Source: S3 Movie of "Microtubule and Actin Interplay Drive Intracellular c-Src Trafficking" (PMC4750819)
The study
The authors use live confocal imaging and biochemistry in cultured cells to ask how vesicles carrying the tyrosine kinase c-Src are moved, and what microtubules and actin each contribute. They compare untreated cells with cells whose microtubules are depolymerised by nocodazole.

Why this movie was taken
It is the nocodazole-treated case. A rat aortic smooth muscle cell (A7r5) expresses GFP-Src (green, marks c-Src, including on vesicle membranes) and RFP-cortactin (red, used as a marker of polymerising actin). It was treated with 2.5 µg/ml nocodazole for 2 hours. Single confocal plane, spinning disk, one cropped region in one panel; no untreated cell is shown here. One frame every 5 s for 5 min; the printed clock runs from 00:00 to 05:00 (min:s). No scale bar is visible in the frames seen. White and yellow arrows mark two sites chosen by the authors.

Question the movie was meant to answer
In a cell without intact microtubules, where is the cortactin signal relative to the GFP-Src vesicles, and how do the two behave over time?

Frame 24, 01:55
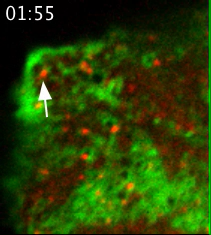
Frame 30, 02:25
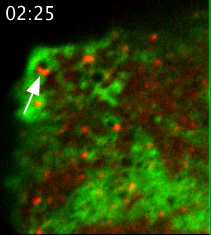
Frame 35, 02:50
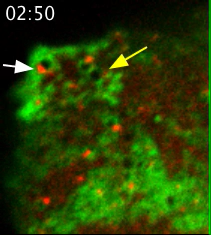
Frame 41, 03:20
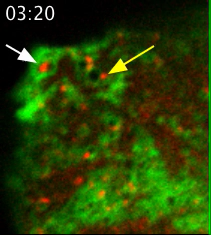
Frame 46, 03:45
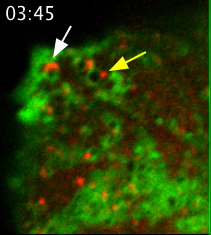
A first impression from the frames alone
Cortactin on the unmarked middle vesicle appears to travel a full turn or more around the rim. Seen: the patch lies on the inner (deep) flank at about 01:40, on the white-arrow side at 01:50, and extends toward the margin at 02:00-02:05. It then caps the margin-facing side at 02:25-02:50, lies on the flank toward the yellow-arrow vesicle at 03:10-03:50, spreads to the inner side at 04:00-04:20, and ends on the flank facing the white-arrow vesicle at 04:45-05:00. If one vesicle is present throughout, this is about one and a quarter turns in about 3 min. My notes described these as separate steps and credited only the white-arrow vesicle with orbiting. Inference: an actin assembly zone may circulate on the membrane by assembly ahead and disassembly behind, or the vesicle may rotate. Main weakness: no clear lumen is visible from about 02:00 to 02:30, so continuity there is assumed.

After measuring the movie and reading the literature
Actin patch circles one small vesicle's rim
In one cell lacking microtubules, a patch of the actin marker cortactin moved about one and a quarter turns, in bursts, around the rim of one of four tracked vesicles; a second showed about three quarters of a turn and two showed no net circuit.

The limits come first. This is one vesicle in one cell, in one focal plane. No other movie opened carries cortactin, so neither repetition across cells nor absence in untreated cells can be tested. The one test of whether the patch steers the vesicle came out against that idea.

Cells without microtubules still move Src vesicles, and the source paper credits actin assembled at the vesicle's rear. The first reader proposed that on an unmarked middle vesicle the cortactin patch circles the rim. The pixels support this. With the lumen located from GFP-Src alone, the patch advances about 455-470 degrees between 1:40 and 5:00. The lumen is faint only at 1:55-2:05, not to 2:30 as the reader feared. Omitting the weak and split-patch frames does not change the total, and cortactin fills the intermediate side in both fast phases. Jitter can occasionally slip a turn.

It is not a steady orbit. The patch wobbles before 1:40, then advances in two bursts with slow drift between. In each burst the arc widens, to 264 degrees in the first, and narrows again; in the second a remnant stays behind. Spread ahead and loss behind fits this better than a rigidly turning vesicle.

Of four vesicles tracked, one makes more than a turn, one about three quarters of a turn, and two none. The behaviour is therefore not general even here, and two agreeing directions say nothing about handedness.

The middle vesicle moves away from its patch more than time-shifted controls do, but the white- and yellow-arrow vesicles do not clearly exceed theirs. In both rotating vesicles the patch angle matches the motion 10-20 s earlier, so the patch trails, as a comet tail would. Patch movement dominates the first burst; elsewhere vesicle movement contributes about as much. Ordinary comet geometry thus explains part of the turn, but not the first burst. That cortactin reports pushing actin, and that nocodazole causes the circling, are inferences.

The paper's text and all four main figures show rear-side comets and randomised motion, but no angular movement. The nearest published result opened is that nocodazole lets mitochondria form actin comet tails, sometimes helically intertwined. What remains new is the frame-by-frame record of one patch making more than a turn on a Src vesicle. I class it as a new case of comet-type motility. Fast volumetric imaging with F-actin and luminal markers, in treated and untreated cells, would decide whether a true travelling zone exists.

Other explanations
1. Comet geometry: the vesicle moves past a slowly changing tail, which trails it. About 0.27. For: patch trails motion in both rotating vesicles; lumen motion supplies about a third of the drift overall, half or more outside the bursts. Against: in the first burst the patch path is 11.3 px and the lumen path 4.6 px.
2. Patch or vesicle replacement, or out-of-plane motion of a 3D cap. About 0.15. For: one focal plane, weak lumen at f24-26, split patch at f48-52. Against: green centre continuous to about 1 px/frame; cortactin fills the intermediate side in both bursts.
3. Rigid rotation of the vesicle. About 0.06. Against: arc width changes about threefold, remnant left behind. The GFP rim test was uninformative.
4. Artefact from drift, arrows or centre error. About 0.02.
Shared direction of two vesicles is not evidence of handedness (n = 2; two others have none).

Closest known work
PMC11076292 (opened, find-passages): nearest. Nocodazole-treated interphase cells form actin comet tails on mitochondria, often two parallel or helically intertwined; explained by symmetry breaking on objects free to move. Same: microtubule loss, asymmetric actin, propulsion. Differs: mitochondria, no patch followed around a rim. Its reference list includes Mitsushima 2010, a revolving actin cluster in mitosis (title only, not opened).
PMC4750819 (source, opened): same cell and rear-side comets; no account of angular movement.
PMC3098849 (opened, find-passages): actin-dependent endosome movement; it hardly detected endosome movement under nocodazole alone, unlike the source paper; no circulating patch in the passages seen.
PMC2738636 and PMC2737101 (listings only): actin symmetry breaking and motility of beads.
Left as new: a frame-by-frame record of a cortactin patch making more than one turn, in bursts, on one Src vesicle. Ten searches of titles and abstracts gave no such case; subscription papers were not covered.

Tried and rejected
First automatic track of the middle vesicle jumped to the yellow-arrow vesicle at f15-17; redone with that vesicle masked. Rigid rotation by GFP rim phase: uninformative. Patch leads heading: came out against, the patch trails. Fixed-tail geometry alone: insufficient for the first burst, adequate for much of the rest. Lower vesicle A: lumen well tracked, phase moves between about -15 and 89 deg without a circuit, then cortactin fades. Lower vesicle B: track fell off the vesicle, discarded. Common handedness: dropped.

